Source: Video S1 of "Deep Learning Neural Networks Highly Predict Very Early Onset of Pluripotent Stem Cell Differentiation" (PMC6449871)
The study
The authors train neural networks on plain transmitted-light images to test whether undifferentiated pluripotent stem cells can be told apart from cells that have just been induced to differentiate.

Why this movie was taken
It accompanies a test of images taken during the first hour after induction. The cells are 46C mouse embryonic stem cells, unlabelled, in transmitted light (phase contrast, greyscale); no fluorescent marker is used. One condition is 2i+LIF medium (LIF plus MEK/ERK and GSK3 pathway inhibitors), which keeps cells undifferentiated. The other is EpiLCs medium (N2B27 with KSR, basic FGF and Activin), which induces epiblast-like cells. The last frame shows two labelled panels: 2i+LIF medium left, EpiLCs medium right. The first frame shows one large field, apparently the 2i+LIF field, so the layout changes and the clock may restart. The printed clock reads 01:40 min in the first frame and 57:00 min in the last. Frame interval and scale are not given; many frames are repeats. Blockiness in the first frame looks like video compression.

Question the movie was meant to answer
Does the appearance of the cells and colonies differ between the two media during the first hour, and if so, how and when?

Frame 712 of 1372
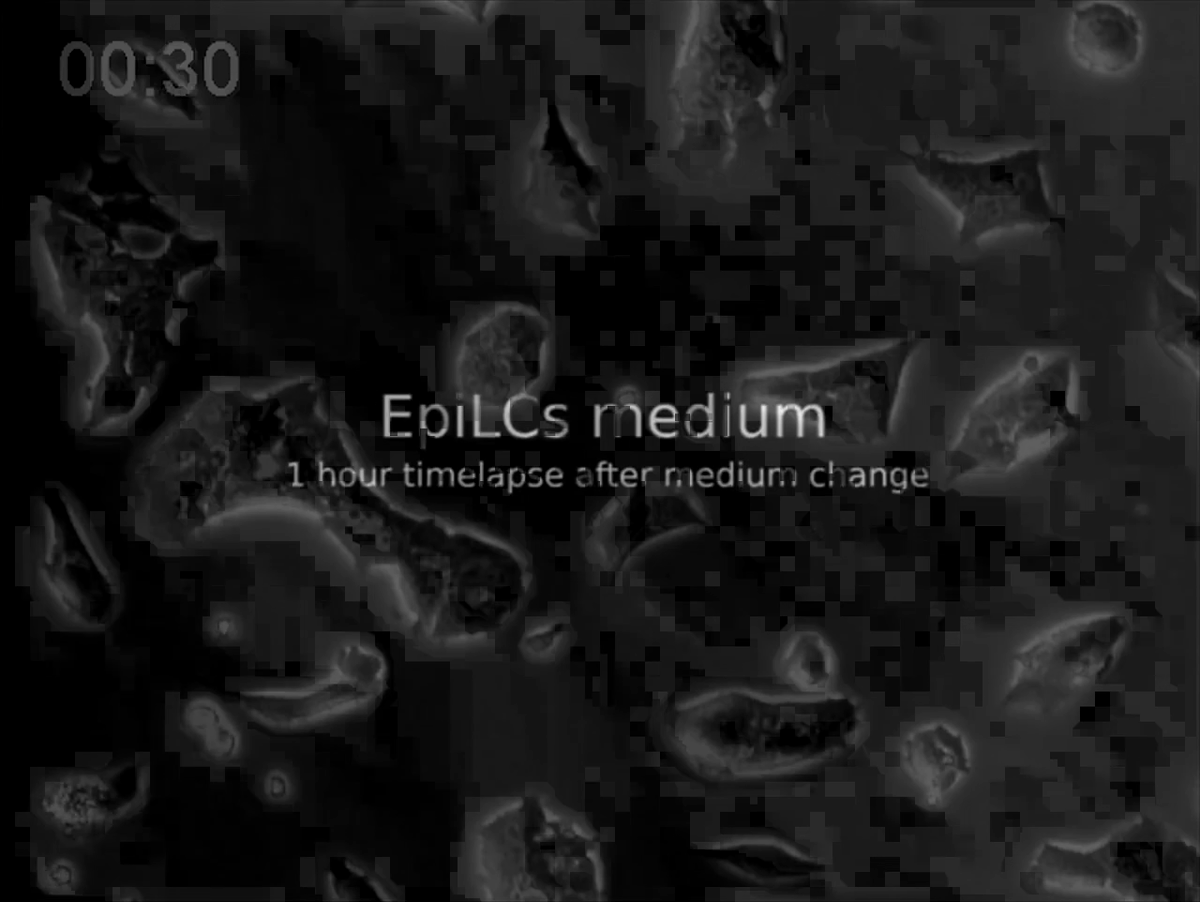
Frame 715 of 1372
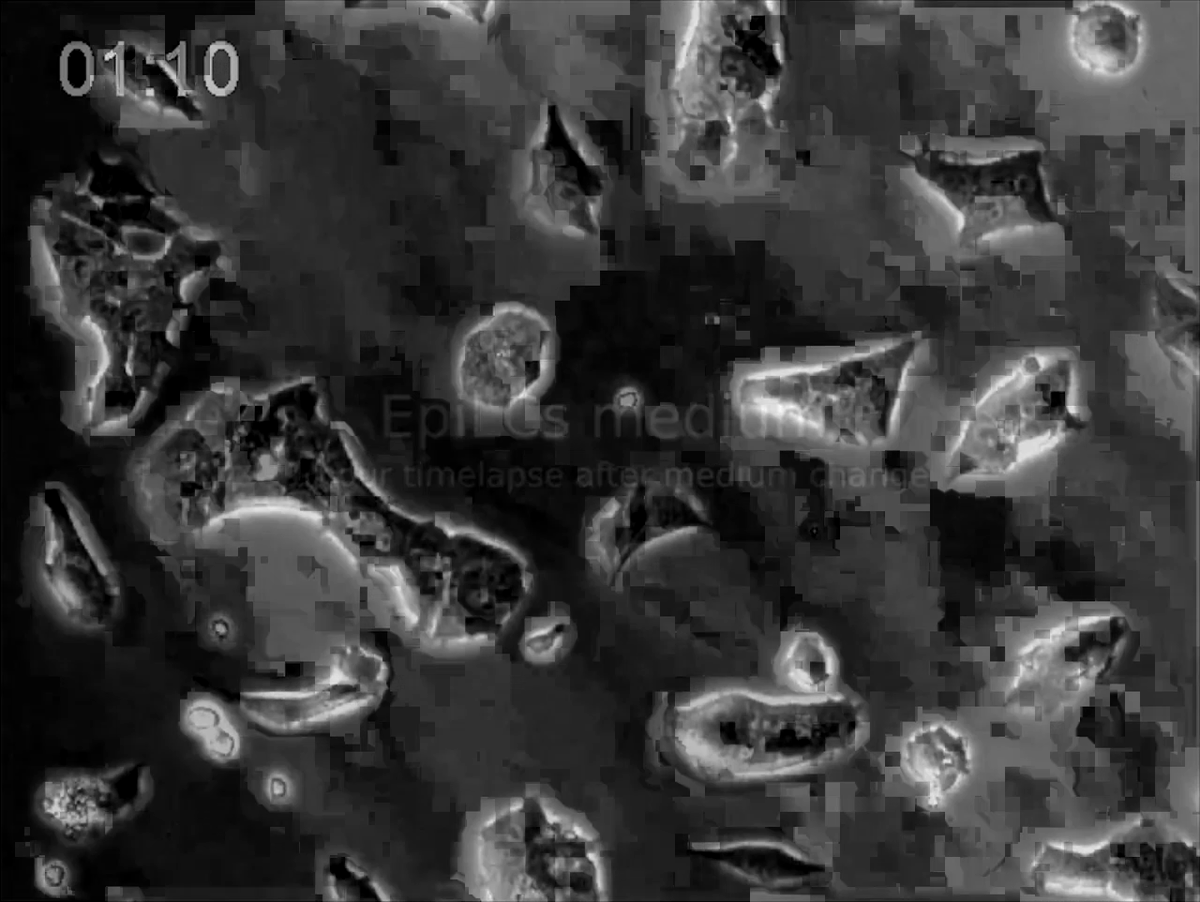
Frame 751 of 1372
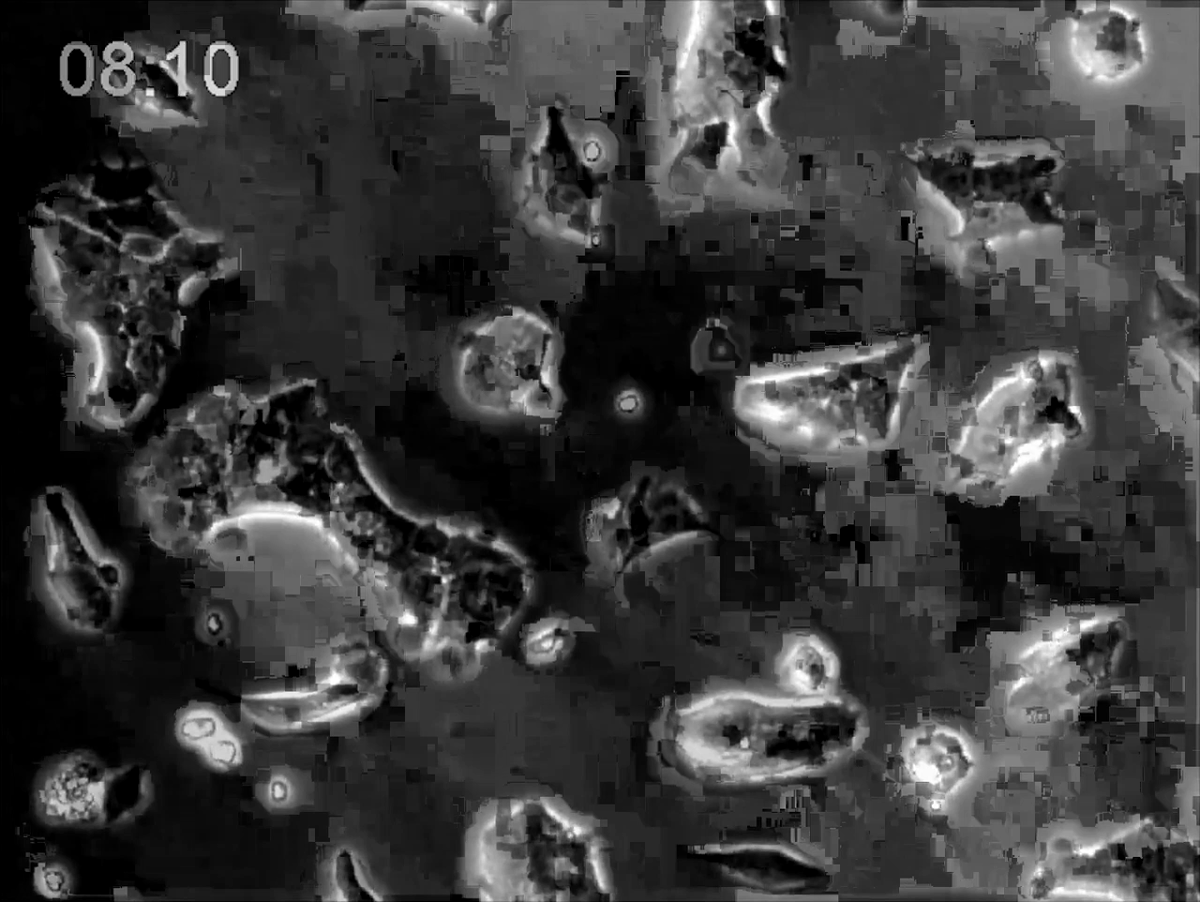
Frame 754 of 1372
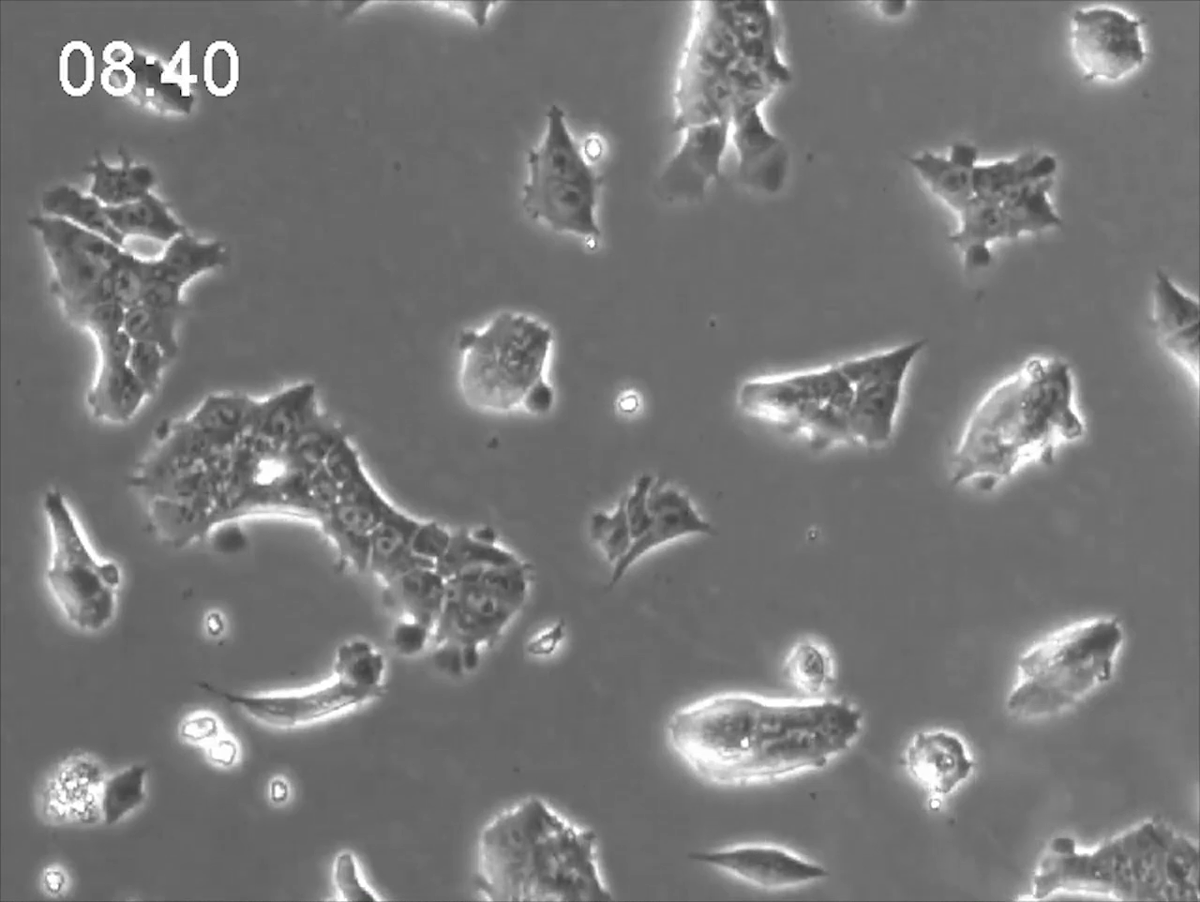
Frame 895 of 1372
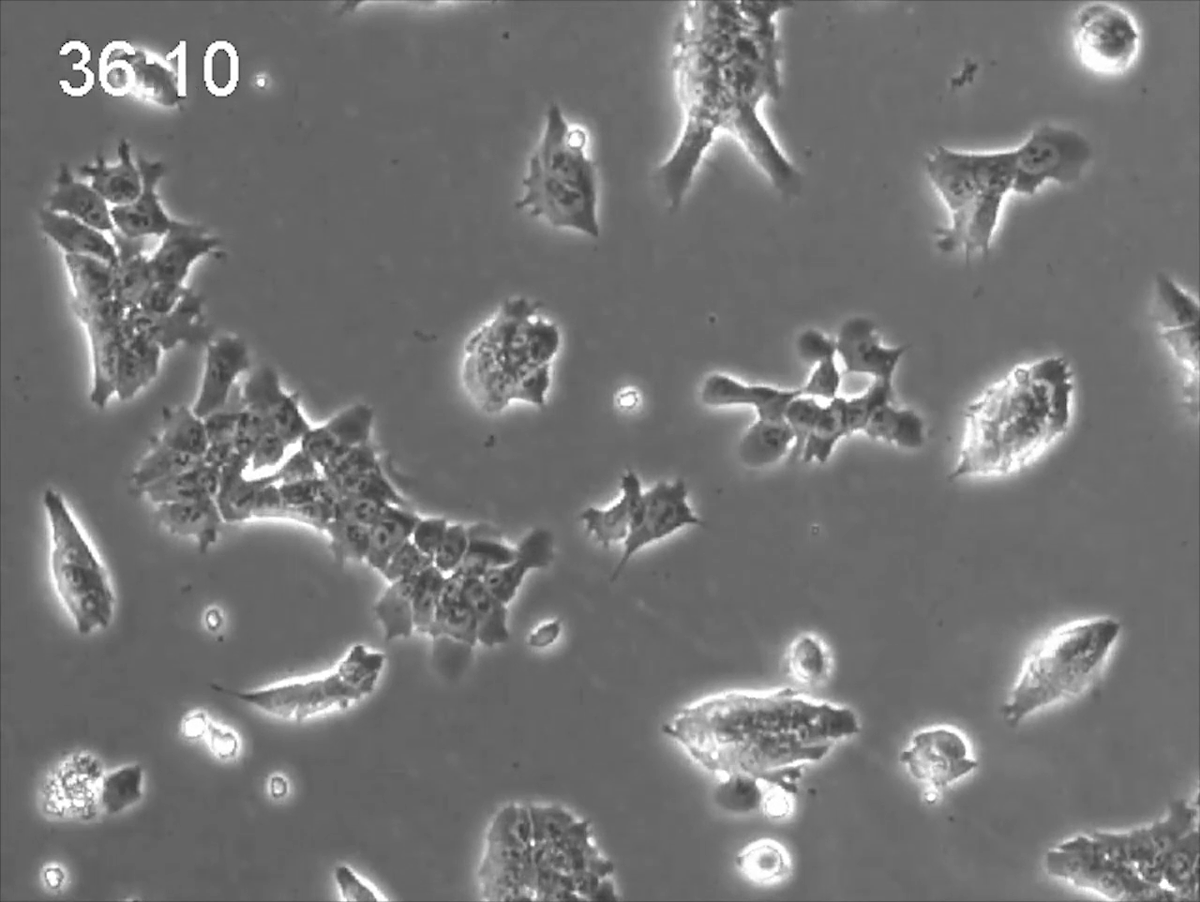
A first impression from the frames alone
Separate groups put out rounded flat lobes within the same few minutes of the medium change. Frames show mostly smooth margins at 00:30-01:10, lobes appearing from about 05:10, and clear phase-dark lobes on several unconnected groups by 08:40. The shared timing suggests a common trigger acting faster than new transcription is likely to. Released ERK, released GSK3, insulin in the serum replacement or the exchange itself are all inferred candidates. A visible response this early would help explain how images from the first hour could be classified.

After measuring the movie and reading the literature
Some stem-cell groups extend lobes within minutes
In one filmed field, 5 of 16 groups of mouse stem cells began to push out rounded dark lobes within about three to seven minutes on the clock after a change to differentiation medium, earlier than the 10 to 20 minutes stated in the paper, but the movie cannot say whether an ingredient or the washing caused it.

Three tests that the claim needs could not be run: there is no frame before the medium change, no second field, and no control that was certainly exchanged. What follows concerns one EpiLC field.

Mouse embryonic stem cells in 2i+LIF form compact, phase-bright groups. The claim was that separate groups push out rounded lobes within the same few minutes of the switch to EpiLC medium. The relevant frames are badly decoded, with brightness doubling at frame 754. I recovered the early minutes in two ways, by adding back the decoding offset and by using the side-by-side replay of the same field, whose errors fall elsewhere.

In that replay, 5 of 16 groups begin a clear new lobe by about 7 min: the left spindle, the long cluster, the central group, the upper-right group and the right oval. One more changes gradually, one is probable, six show none and three cannot be read, including the top-left cluster that the first reader named. The spindle is smooth to 2.3 min and has a knob at 3.5. The long cluster's inner lobe is absent at 4.0 min, starts at about 5.2 and is near full size by 8.7-9.8. These lobes remain visible in clean frames from 08:40.

So early lobes are real on a minority of unconnected groups. Synchrony is loose: onsets span 3-4 min and protrusion peaks later, near 26-30 min. Late in the hour the EpiLC field makes new dark edge area several-fold faster than 2i+LIF (77-106 against 7-18). Early on, none of 18 2i+LIF sites shows a clear lobe, with one ambiguous and many partly masked. Box-averaged early change did not separate the media, so the early contrast rests on inspection by eye.

Cause is untested. Growth over minutes and persistence suggest lamellipodia rather than blebs, and the timing suggests signalling without new transcription; both are inferences. Release of MEK/ERK, release of GSK3, bFGF, Activin and KSR changed together, and cells were washed twice in PBS. Methods give controls fresh 2i+LIF, but the title cards mention a change only for EpiLC.

The paper already reports shape change in this movie from 10-20 min and raised phospho-ERK with altered actin at 1 h. Its 1-h-trained network recognised 76 of 320 differentiating images at 10 min, so early lobes do not by themselves explain later accuracy. The nearest mechanistic study filmed from 6 h. What remains new is an earlier onset, in 5 of 16 groups of one field, of a change already known.

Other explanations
1. Medium exchange and PBS washes alone: about 25-30% as main cause of the first lobes. For: induction includes two PBS washes; the title cards read '1 hour timelapse after medium change' for EpiLC and only '1 hour timelapse' for 2i+LIF. Against: Methods say control cells received fresh 2i+LIF, though not for the movie specifically; protrusion continues for an hour.
2. Codec artefact: under 3% for the five counted groups, because two differently corrupted encodings agree and the lobes persist into clean frames. It does invalidate reading frames 715-751 at face value.
3. Lobes already present before the change: about 5% for the counted sites, which are smooth or lobe-free at 1-2 min. For: no pre-change frame exists, and some groups were irregular at the start.
4. Blebbing from weaker membrane-cortex attachment: about 15% as the nature of the lobes. For: mouse ES cells bleb before spreading, and CHIR removal lowers phospho-ERM and membrane tension (PMC7875115). Against: slow growth and long life.
5. Field difference (larger, looser groups in EpiLC): may contribute to the between-field contrast; one field each, so not excluded. It does not explain new lobes at previously smooth sites.
Released MEK/ERK, released GSK3, bFGF, Activin and KSR changed together and cannot be separated. Insulin is a weak candidate, because standard N2B27 already contains it (established knowledge).

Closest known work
NEAREST: PMC6449871 (source, opened): same movie, same kind of change, stated from 10-20 min. What is left as new: onset at about 3-7 min in 5 of 16 groups, lobe form and persistence.
PMC7875115 (Membrane Tension Gates ERK-Mediated Regulation of Pluripotent Cell Fate; passages opened): mouse ES cells leaving 2i+LIF on gelatin bleb and then spread as membrane tension falls; CHIR removal, not PD03 removal, lowers phospho-ERM. Differs: N2B27 without bFGF/Activin/KSR; its movie starts 6 h after the change.
PMC6414319 (dynamic blebbing in human ES cells; passages opened): blebs in freshly plated cells; different trigger and setting.
PMC10904226 (RSK/GSK3 and FilGAP; abstract only): growth factor to Rac regulator in cancer cells; a possible route only.
Ten searches found no report of minute-scale protrusion after 2i release; titles and abstracts of open papers only.

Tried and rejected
Reading the corrupted frames directly. Automatic new-dark-area counts in the side-by-side copy before about 25 min: higher in EpiLC, but also score codec blocks in background, so not used as evidence. Box-averaged change at 2-12 min: did not separate the media; 2i+LIF boxes also score high early, and codec settling or halo flicker is a likely but unproven reason. Lobe-area counts for spindle, centre and UR_top include cell-body pixels and are not used for onset; only the long-cluster inner lobe starts from zero. Traces for UR_right and UR_bot, and the repaired centre trace before about 6 min, are block-covered and not used. A matched early lobe rate for 2i+LIF could not be measured; absence there is visual, unblinded and partial.

